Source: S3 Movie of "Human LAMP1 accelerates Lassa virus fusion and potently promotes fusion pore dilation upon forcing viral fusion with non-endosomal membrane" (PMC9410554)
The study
The authors follow single virus particles carrying the Lassa virus glycoprotein (HIV-1-based pseudoviruses) as they enter human A549 or chicken DF-1 cells, and test what the receptor human LAMP1 does in viral fusion.

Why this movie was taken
It is an example of a particle entering by the normal endosomal route, without forced acid treatment, in a live DF-1 chicken fibroblast expressing wild-type human LAMP1. The cell itself is not labelled. Particles carry two markers: free mCherry (red), a viral content marker that can leave through a large enough fusion pore, and YFP-Vpr (green), which stays with the viral core and dims at acidic pH. A particle with both looks yellow or orange. Frames are maximum projections of 4 planes 1.5 µm apart, taken every 6 s; the printed clock (min:s) runs from 28:00 to 54:30. Playback is slowed in part, so images repeat; a white arrow may mark the particle of interest. Single panel; scale bar 2 µm.

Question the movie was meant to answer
How do the red and green signals, and the position, of a single particle change over time?

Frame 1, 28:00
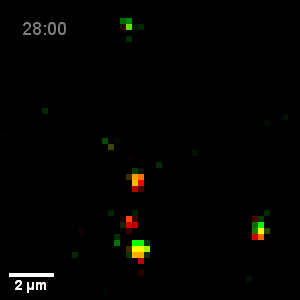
The system is a set of single HIV-1-based pseudoviruses, carrying Lassa glycoprotein on their envelopes, on or inside an unlabelled chicken fibroblast that expresses human LAMP1. In other work, Lassa virus is taken up from the surface and carried to acidic late endosomes, where its glycoprotein engages LAMP1 and fuses the viral and endosomal membranes; chicken LAMP1 supports this poorly, hence the human version. Free mCherry can escape into the cytosol once a fusion pore is wide enough, whereas YFP-Vpr stays with the core and dims if the virus interior acidifies. The two markers could therefore separate acidification, pore opening and content release in one particle, without forced acid.

At 28:00, several particles hold both markers, so these have not fully released their mCherry. Their balance varies: two neighbouring central particles are mCherry-dominated, most strongly the lower one, while the particle just below them and the one far to the side keep strong YFP. Weak YFP may mean an acidified interior, but could equally reflect little Vpr packaged. The YFP-dominated particle at the far end may have lost mCherry or never carried much. Marker offsets within particles run in a similar direction, so they are probably channel misalignment rather than separating contents. Without a membrane or endosome label, one frame cannot show which particles are internalised.

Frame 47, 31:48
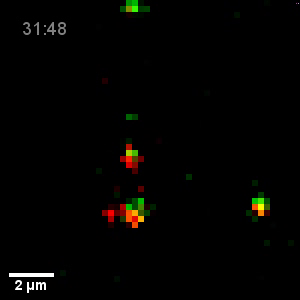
One virus appears to be riding a moving compartment with its contents still sealed inside. The mCherry-dominated particle beside the brightest central one sets off within seconds of the start: it is over 1 µm away by 28:12 and nearly 4 µm away by 28:30, then doubles back about 2.5 µm by 28:48. It wanders there within roughly 2 µm, pausing and stepping, until about 31:30, and by 31:48 lies about 1 µm from the brightest particle, almost touching it. Such a dash-and-pause pattern would suit motor-driven endosome transport, but no compartment is labelled. Its YFP-Vpr is already barely detectable from 28:06 while mCherry persists, as expected for an acidified, unfused virus, though low Vpr packaging remains possible because the dimming itself was not recorded.

The other four particles shift roughly 1 µm or more in the same direction, so much of that is probably cell or stage drift. Their marker balance only fluctuates, with no lasting mCherry loss, so none shows a content-releasing pore. The YFP-dominated particle at the far end repeatedly shows mCherry, so the earlier suggestion that it had lost it looks wrong.

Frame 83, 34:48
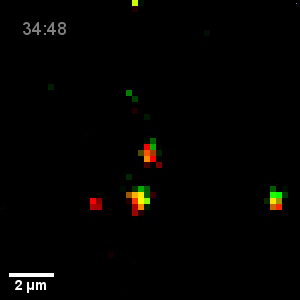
The mCherry-only virus keeps moving without releasing its contents, so it is probably still sealed inside a mobile endosome. It separates from the brightest particle to about 2 µm by 32:48, is back within about 1.2 µm at 33:18, and lies roughly 2 µm away again at 34:48. Its neighbours meanwhile mostly creep in a shared direction, so drift alone cannot explain this. Back-and-forth motion could reflect opposing motors pulling on one endosome, though constrained wandering is possible.

The virus is not clearly found at 34:18, but a compact mCherry spot, presumably the same virus, is bright again by 34:48; a focus change or brief excursion is likelier than pore opening, since released mCherry would not return. Its YFP-Vpr stays undetectable, consistent with a sustained acidic interior but still not excluding low packaging.

The two-marker particles only flicker. A dim YFP-Vpr spot recurs above the upper central one, perhaps a core without mCherry or autofluorescence.

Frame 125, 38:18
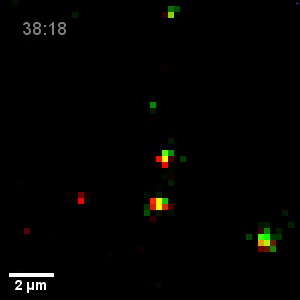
The mCherry-only virus still has a sealed interior. Its mCherry weakens to uncertain spots at 36:30 and 37:42 but is compact and bright again at 38:18, so the dips are probably focus changes or noise; mCherry lost through a pore would not come back. It shifts back and forth and ends about 3.5 µm from the brightest central particle, up from 2 µm, keeping the mobile-endosome reading likely. YFP-Vpr does not recover, consistent with continued acidity or low packaging.

The particles no longer move as one, so stage drift alone cannot explain their displacement, as earlier notes largely supposed. The side particle creeps about 1.8 µm crosswise to the central pair's smaller shift, keeping both markers. At roughly 0.5 µm/min net, this resembles slow cytoplasmic or cortical flow, or cell deformation, more than sustained motor runs.

The dim YFP-Vpr spot keeps pace with the central pair, suggesting a real cell-associated structure rather than noise.

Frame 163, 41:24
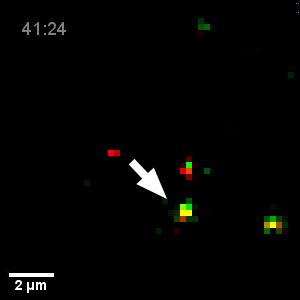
The arrowed virus, the brightest of the central pair, begins to move on its own shortly before 41:24, still without fusion or content release. Until 41:00 it drifts about 0.9 µm together with its partner, and during the last minute of that it hardly moves, so both are probably carried by the same cell movement. From 41:06 it jerks back and forth, by up to about 0.65 µm in 6 s, while its partner stays within about 0.1 µm. This is more than drift and could be a motor starting to pull on the vesicle that holds it, or a virus tugging on a loose surface attachment. Its mCherry share rises and falls between frames, standing out at 41:00 and looking weaker 24 s later, but both markers still overlap, so mCherry has not lastingly escaped. Its YFP-Vpr shows no sustained dimming either.

The mCherry-only virus wanders much farther. It drops out of view in several frames, such as 39:54 and 41:12, but is clear in between, at 40:00 to 40:12 and 40:36, and is compact and bright at 41:24 nearly 2 µm from a faint spot seen at 41:00, assuming that is the same virus. That supports a sealed virus in a motor-driven endosome, though still without a compartment label. Earlier notes made this virus the main candidate, but the arrow identifies the two-marker central particle as the one to follow.

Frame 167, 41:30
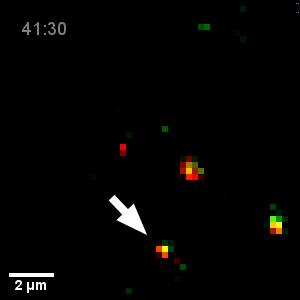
The arrowed virus has just broken into fast transport of its own, probably as cargo of an endocytic vesicle pulled along a microtubule. In 6 s it travels about 2 µm, leaving nothing bright behind, while its former partner and the side particle barely shift. A mean of roughly 0.3 µm/s is within the range of dynein- or kinesin-driven vesicles in other cells, and much faster than actin-flow "surfing" on the cell surface. After the short back-and-forth that began at 41:06, this directed run is the first good sign that this virus is internalised.

Its mCherry travels with it, so no content-releasing pore has opened. Its YFP-Vpr covers less area and the balance tips toward mCherry. That could be the start of acidification of the virus interior, but a focus change or rapid motion could also do it, and one frame is within earlier flicker. Sustained YFP-Vpr dimming with retained mCherry would support acidification.

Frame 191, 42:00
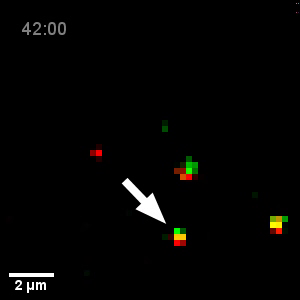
The arrowed virus has stopped its fast run and now shows stop-and-go transport with its contents sealed in. It stays within about half a micrometre from 41:30 to 41:54, then steps roughly 0.7 µm in 6 s while its former partner and the side particle barely move. Pauses between short runs suit a vesicle whose motors detach, stall or compete on microtubules, though no vesicle or track is labelled.

Its YFP-Vpr is strong again from 41:36 and overlaps mCherry through 42:00, so the tip toward mCherry at 41:30, floated earlier as possible acidification, was probably flicker or a motion effect. The virus interior therefore shows no sign of sustained acidification. This does not prove that the vesicle around it is neutral: in other work an intact viral membrane shields the interior of an HIV-1 pseudovirus even inside an acidic endosome (PMC10406333). Retained mCherry argues against a content-releasing pore.

The mCherry-only virus shuttles about 1.2 µm out, back and out again, its mCherry dimming and recovering without any return of YFP-Vpr; it too still appears sealed.

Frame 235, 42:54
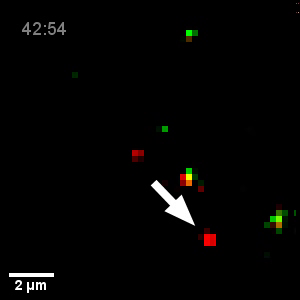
The arrowed virus has probably acidified inside while keeping its mCherry, which means protons now cross its membrane although proteins do not. In other work, pseudoviruses with influenza haemagglutinin stay neutral inside acidic endosomes, whereas Lassa glycoprotein, once acid starts to reshape it, makes the viral membrane leaky to protons, usually within about a minute of the endosome acidifying (PMC10406333). YFP-Vpr loss would therefore report an acidic carrier and a membrane made permeable before fusion. The loss takes roughly 40 s: YFP-Vpr falls to about a third at 42:12 and 42:18, recovers briefly at 42:24, then is almost gone at 42:36, with only traces at 42:42 and 42:48 and none visible at 42:54. Its mCherry stays compact and bright, so focus loss is unlikely, and no content-releasing pore has opened. Neighbouring particles flicker but still show YFP-Vpr at 42:54, arguing against general bleaching. Earlier dips recovered within a frame or so, so later frames must confirm that this one lasts.

The dimming happens during a pause: the virus stays within about 0.8 µm until 42:42, then travels roughly 1.9 µm by 42:54 while its former partner barely moves. That suits renewed motor-driven endosome transport. If a pore later opens to the neutral cytosol, YFP-Vpr should brighten again, with mCherry loss once the pore is wide enough.

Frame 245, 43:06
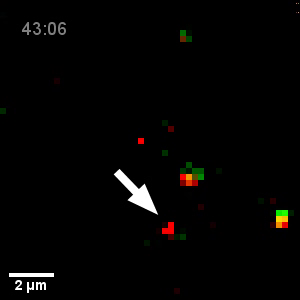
The arrowed virus is still sealed inside a probably acidified carrier, which now moves fast in both directions. It travels about 1.6 µm toward the side particle by 43:00, then reverses and covers roughly 3 µm by 43:06, averaging about 0.5 µm/s, assuming it is the same virus. Its former partner and the side particle hardly move, so drift cannot explain this. Such a reversal suits an endosome that engages both dynein and kinesin on microtubules, as late endosomes do in other cells, although neither the endosome nor the tracks are labelled.

Its YFP-Vpr has not recovered: none shows at 43:00, and the faint specks beside it at 43:06 match background. The loss has now lasted about 30 s, longer than earlier dips, while other particles keep YFP-Vpr, which strengthens the acidification reading. Its mCherry shrinks at 43:00 but is stronger again at 43:06, so that dip probably reflects motion or focus, not release through a pore.

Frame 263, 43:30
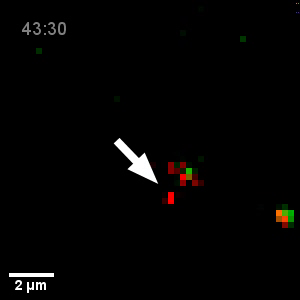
The arrowed virus stays sealed in a probably acidified carrier, which has dropped from fast runs to slow, mostly one-way transport. After the reversal it moves about 0.7 µm in 6 s, then only 0.2-0.4 µm per frame, ending roughly 1.4 µm from its 43:06 position and about 1.3 µm from its former partner, which barely moves. Weaker motor engagement, a motor tug-of-war or crowding could each slow an endosome this way.

Its YFP-Vpr stays essentially absent, apart from a single faint speck at 43:18, while the partner and side particle keep theirs. The loss has now lasted nearly a minute, making lasting acidification more likely than flicker. Its mCherry covers less area at 43:30 but is still intense, within earlier fluctuation, so neither marker suggests a pore.

The mCherry-only virus probably drifts toward the former partner, dimming on the way; the mCherry now scattered beside that partner may be this virus rather than leaked content. The far particle vanishes only at 43:30, too briefly to interpret.

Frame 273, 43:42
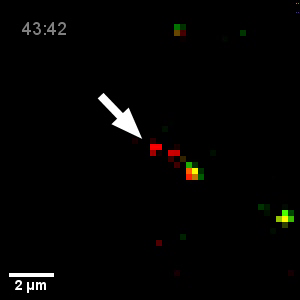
The arrowed virus is still sealed in a probably acidified endosome, and the slow phase has given way to fast, turning transport. It travels about 1.6 µm by 43:36, then swings roughly perpendicular and covers another 1.4 µm by 43:42, at about 0.25 µm/s, while its former partner hardly moves. A sharp turn like this could come from switching between crossing microtubules, though no tracks are labelled. Its mCherry looks more diffuse at 43:36 but is compact and bright again at 43:42, so it did not leak out. YFP-Vpr has now been essentially absent for over a minute, with no recovery that would signal a pore to neutral cytosol.

The mCherry scattered beside the former partner resolves into a separate compact spot about 1.2 µm away, supporting the idea that it is the other mCherry-only virus and not released content. The two mCherry-only viruses end only 0.9 µm apart, so their identities could be confused, although the arrow's assignment needs the shorter steps. The far particle is back with both markers, so its disappearance was transient.

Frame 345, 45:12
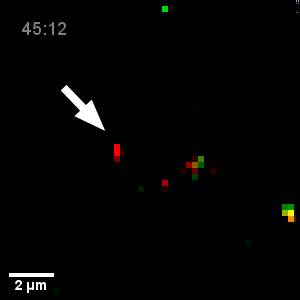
The arrowed virus is still sealed inside a probably acidified endosome, which makes a long out-and-back excursion in short bursts. It first moves only about 0.6 µm out and back, then jumps about 2.8 µm toward the far particle between 43:54 and 44:00, nearly 0.5 µm/s. After an 18 s pause it goes on to about 4 µm from its 43:54 position by 44:30. It then reverses and covers about 3.3 µm in the next 12 s, nearly 0.3 µm/s, stays within about 0.7 µm until 45:06, and sets off again, covering 1.4 µm in the last 6 s. The former partner and side particle move little, so this is not cell drift. A second large reversal, with pauses between bursts, supports a carrier whose dynein and kinesin alternate, as in late endosomes of other cells.

YFP-Vpr has now been essentially absent for more than two and a half minutes, making brief flicker unlikely. The virus keeps compact mCherry, brightest around 44:54, so no content-releasing pore has opened; a small pore would be expected to restore YFP-Vpr.

The former partner weakens in both markers from 44:42, which suits defocus better than selective mCherry release. The other mCherry-only virus fades and reappears, ending about 2.6 µm from the arrowed one, so the two are easily told apart again.

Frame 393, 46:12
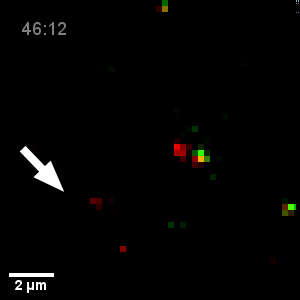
The arrowed virus's carrier makes another run and then parks, and its mCherry has just dropped, which could be the start of content release or only a dip. It travels about 1.7 µm by 45:18 and another 1.3 µm by 45:24, roughly 0.2-0.3 µm/s, then turns back and shuttles by 0.5-0.8 µm until 45:48, and from then stays within about 0.3 µm. That suits a motor-driven endosome that stalls or becomes tethered after opposing pulls.

Its mCherry is compact and bright through 46:06 but falls to about a fifth at 46:12, while the mCherry-only neighbour and the former partner stay bright. A pore wide enough for mCherry would do this, but so would a local focus shift, and earlier dips recovered. YFP-Vpr remains absent, so the interior still appears acidic, with no reneutralisation to support a pore to the cytosol.

The other mCherry-only virus probably overlaps the former partner from 45:30, tipping its balance toward mCherry, then separates by about 1 µm at 46:12. The partner still carries both markers, so it has not released its content.

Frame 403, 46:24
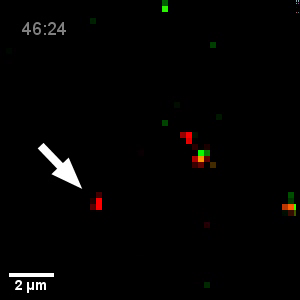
The arrowed virus has not fused. Its mCherry is compact and bright again at 46:18 and still intense at 46:24, so the drop at 46:12, raised earlier as possible content release, was most likely a focus change or noise, because mCherry lost to the cytosol would not return. YFP-Vpr remains undetectable, now for almost four minutes, as expected for a sealed virus in a persistently acidic endosome with no pore to the neutral cytosol.

Its carrier steps about 0.7 µm and returns within 12 s, ending close to where it began, while the former partner stays put. This small excursion suggests a loosely tethered endosome or brief opposing motor pulls rather than another long run; the parking seen earlier was therefore not complete immobilisation.

The other mCherry-only virus takes steps of about 0.4-0.5 µm around the former partner and keeps its content. The far particle shows YFP-Vpr alone at 46:24, but its mCherry has flickered before, so this is not yet evidence of release.

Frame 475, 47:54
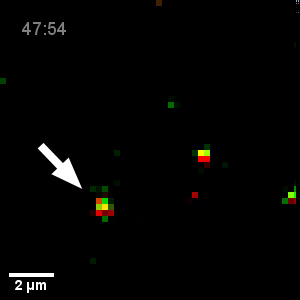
The arrowed virus has probably fused with its endosome through a small pore. YFP-Vpr is still absent at 47:24, as it has been for nearly five minutes, but by 47:30 it is back at full strength, within one 6 s interval, and it stays bright to 47:54, overlapping retained mCherry. Protons could leave through a narrow pore to the neutral cytosol, restoring YFP-Vpr, while mCherry is too bulky to pass. The loss took about 40 s, so this return is much the faster step. The recovery also shows that YFP-Vpr was quenched by acid, not bleached or lost.

A sudden leak or loss of acidity in the endosome itself would look the same. Its mCherry, rather weak from 47:06, also brightens at 47:30, nearly doubling at once, so a second two-marker virus joining the carrier must be considered. It is less likely because no such particle is seen approaching; a slight focus change is a simpler reason. The apparent fusion happens while the carrier is parked: it stays within about 0.35 µm from 46:54 to 47:54, the quietest stretch since its runs began. If the pore widens, mCherry should drop while YFP-Vpr stays.

The other mCherry-only virus stays close to the former partner until about 47:24, then probably reappears as the weak spot that ends about 1.5 µm from it, without YFP-Vpr recovery.

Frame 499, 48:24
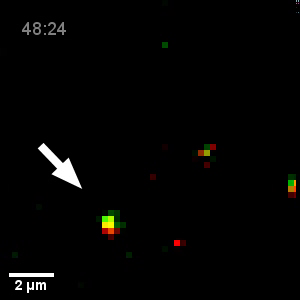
The arrowed virus most likely has a small, stable fusion pore that has not widened. YFP-Vpr stays bright in every frame through 48:24, nearly a minute after it recovered at 47:30, so the virus interior remains close to neutral rather than re-acidifying. mCherry still overlaps it. It weakens at 48:18 but is back at 48:24, so that dip is flicker rather than release. When the pore of another particle in the same study widened, mCherry vanished for good within 6 s, less than half a minute after YFP-Vpr returned; nothing like that happens here. A pore that passes protons but holds back mCherry fits this, although lasting loss of acidity by the endosome itself still would too.

The virus creeps about 0.9 µm while its former partner barely moves. This suggests that the core is still held at its carrier, which drifts slowly with no fast run.

The partner dims in both markers from about 48:06, which suits defocus better than selective mCherry release. The other mCherry-only virus, assuming the intermittent spots are one particle, travels about 2.7 µm away from the partner and is compact at 48:24 without YFP-Vpr, so it shows no sign of fusing.

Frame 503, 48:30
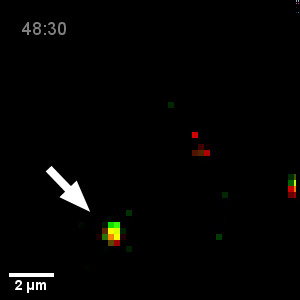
The arrowed virus still looks like a core held at its carrier behind a small, unwidened fusion pore. YFP-Vpr is as strong as at 48:24, almost a minute after it recovered, so the interior stays near neutral. Intense mCherry still overlaps it, so the content has not escaped; lasting loss of acidity by the endosome itself remains an alternative. Both markers move together by about 0.5 µm in 6 s, somewhat faster than the recent creep but far slower than the earlier runs. This is probably a brief pull or wobble of the carrier, since the former partner barely moves, and the core has not separated from the remaining content.

The former partner is weak, with almost no YFP-Vpr. This matches its continuing dimming and is too brief to call acidification. The other mCherry-only virus is missing from its last position. A new mCherry speck beside the partner lies nearly 5 µm away, too far to link confidently, and one missing frame is not evidence of release because this virus has reappeared before.

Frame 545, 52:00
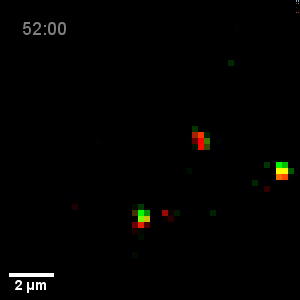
The arrowed virus still looks like a fused virus whose pore has stayed too small to release its contents. YFP-Vpr remains bright four and a half minutes after it recovered, so the interior has not re-acidified, and a brief endosomal pH fluctuation is now unlikely; lasting loss of acidity by the carrier is not excluded. mCherry fluctuates and from about 49:36 averages roughly a quarter to a third lower, but it still overlaps YFP-Vpr at every time, and the former partner's mCherry falls by a similar fraction, so bleaching or focus explains this better than slow release. In other work YFP-Vpr drifts off the core within minutes once a virus has released its content (PMC4625717); its persistence here also fits a core that has not been let out.

The virus creeps and changes direction, then shifts about 1.1 µm between 51:24 and 52:00 while the former partner barely moves. This is slower than the runs before YFP-Vpr recovered, and suits a core still held at a weakly pulled endosome. The markers' slight offset matches the side particle's, so the core is not separating.

An mCherry-only spot nearby is probably the other sealed virus, which approaches from 50:18, rather than leaked content. The partner regains both markers at 48:48, supporting defocus over acidification.

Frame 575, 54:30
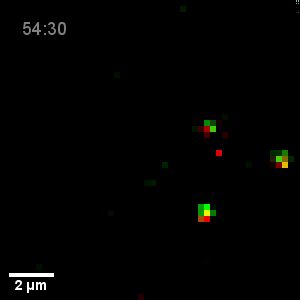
The arrowed virus ends the movie as it has been since YFP-Vpr recovered: probably fused through a pore that passes protons but never widens enough to free its contents. YFP-Vpr stays clearly visible to 54:30, seven minutes after recovery, so the interior has not re-acidified. Its mCherry gives the one real challenge to this reading: it sinks from about 53:06 and by 54:12 is down to about a fifth, while YFP-Vpr falls by only a third. At 54:18 to 54:30 mCherry is back at about three quarters of its 52:00-52:54 level and overlaps YFP-Vpr again. Content lost to the cytosol could not return, so this was more likely a focus change than release. Opening a pore and enlarging it thus seem to be separate steps, though lasting loss of acidity in the carrier cannot be excluded.

Movement resumes after a slow start: the virus advances about 1.5 µm by 53:18, backs up about 0.7 µm, then advances to finish nearly 3 µm from its 52:00 position, while its former partner shifts only about 0.7 µm. YFP-Vpr and the mCherry that is visible travel together, suggesting a core still attached to a motor-pulled endosome.

The mCherry-only virus probably runs about 3 µm toward the partner by 52:54, overlaps it around 54:06 and separates by 54:30, still without YFP-Vpr recovery.

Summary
A pseudovirus carrying Lassa glycoprotein enters by being carried into acidic endosomes, where, from other work, the glycoprotein engages LAMP1 and fuses the membranes. YFP-Vpr reports the pH inside the virus, and free mCherry reports whether the virus has released its content. From 28:00 to 41:00 the arrowed virus keeps both markers and drifts slowly with its neighbour. It starts to jerk on its own at 41:06 and jumps about 2 µm by 41:30, probably as endosome cargo on microtubules. YFP-Vpr fades over about 40 s and is almost gone by 42:36 while mCherry stays, so the virus interior has probably acidified. In other work this happens because the acid-triggered Lassa glycoprotein makes the viral membrane leaky to protons before fusion (PMC10406333). Fast, reversing runs of up to about 0.5 µm/s follow, then slower shuttling from about 45:24 and parking from about 46:54. YFP-Vpr is absent at 47:24 and back at full strength at 47:30, most likely because a small fusion pore let protons escape to the neutral cytosol. It stays visible to 54:30 with mCherry still overlapping at the end, so the pore apparently never widens. The former partner and side particle show no lasting acidification or release. A second virus shows essentially only mCherry from 28:06 on.

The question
The arrowed virus first carries both markers (41:30), then loses YFP-Vpr while keeping mCherry (42:36 to 47:24; see 43:30), and finally regains YFP-Vpr without losing mCherry (47:30 to 54:30; see 47:54). The mCherry dips recover, both the single-frame one at 46:12 and a minute-long one that ends at 54:12, whereas in a particle of the same study that did release its content, mCherry disappeared within 6 s and did not return. Its position changes from slow shifts to fast, reversing runs, then to parking at YFP-Vpr recovery, slow creep and later renewed movement. The movie answers this descriptive question clearly for this particle, although with flicker and some uncertain tracking. It only partly answers what the sequence means: a small pore is the best reading, but a lasting loss of acidity by the endosome, or damage to it, would look the same. With no cell lacking human LAMP1 for comparison, it cannot show LAMP1's role.

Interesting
First, YFP-Vpr stays quenched for about five minutes and then recovers within 6 s. In other work the average wait in DF-1 cells with human LAMP1 is about 8 min, and the viral membrane probably turns leaky already in early endosomes (PMC10406333). The acid that first changes the glycoprotein may thus not be enough for fusion, and the virus may wait for lower pH or for a LAMP1-rich compartment. The delay is clear, its cause is a guess. Labelled LAMP1 and a calibrated pH sensor, in cells with and without human LAMP1, would test it.

Second, the carrier slows about two minutes before YFP-Vpr recovers and is parked when it does, and the virus later moves nearly 3 µm between 52:00 and 54:30. The core may stay attached to a moving endosome behind a narrow pore; in other work YFP-Vpr is shed from cores within minutes of content release (PMC4625717), and here it persists for seven. Attachment is moderately likely; a link between parking and fusion is weak from one event. Endosome and microtubule labels, motor inhibition and many tracks would help.

Third, the mCherry-only virus keeps moving for over 20 minutes without YFP-Vpr recovery. It may be an acidified virus that fails to fuse, or one with little Vpr. Confidence is low, given its track gaps. Late neutralisation with ammonium chloride should restore YFP-Vpr only if it was quenched.

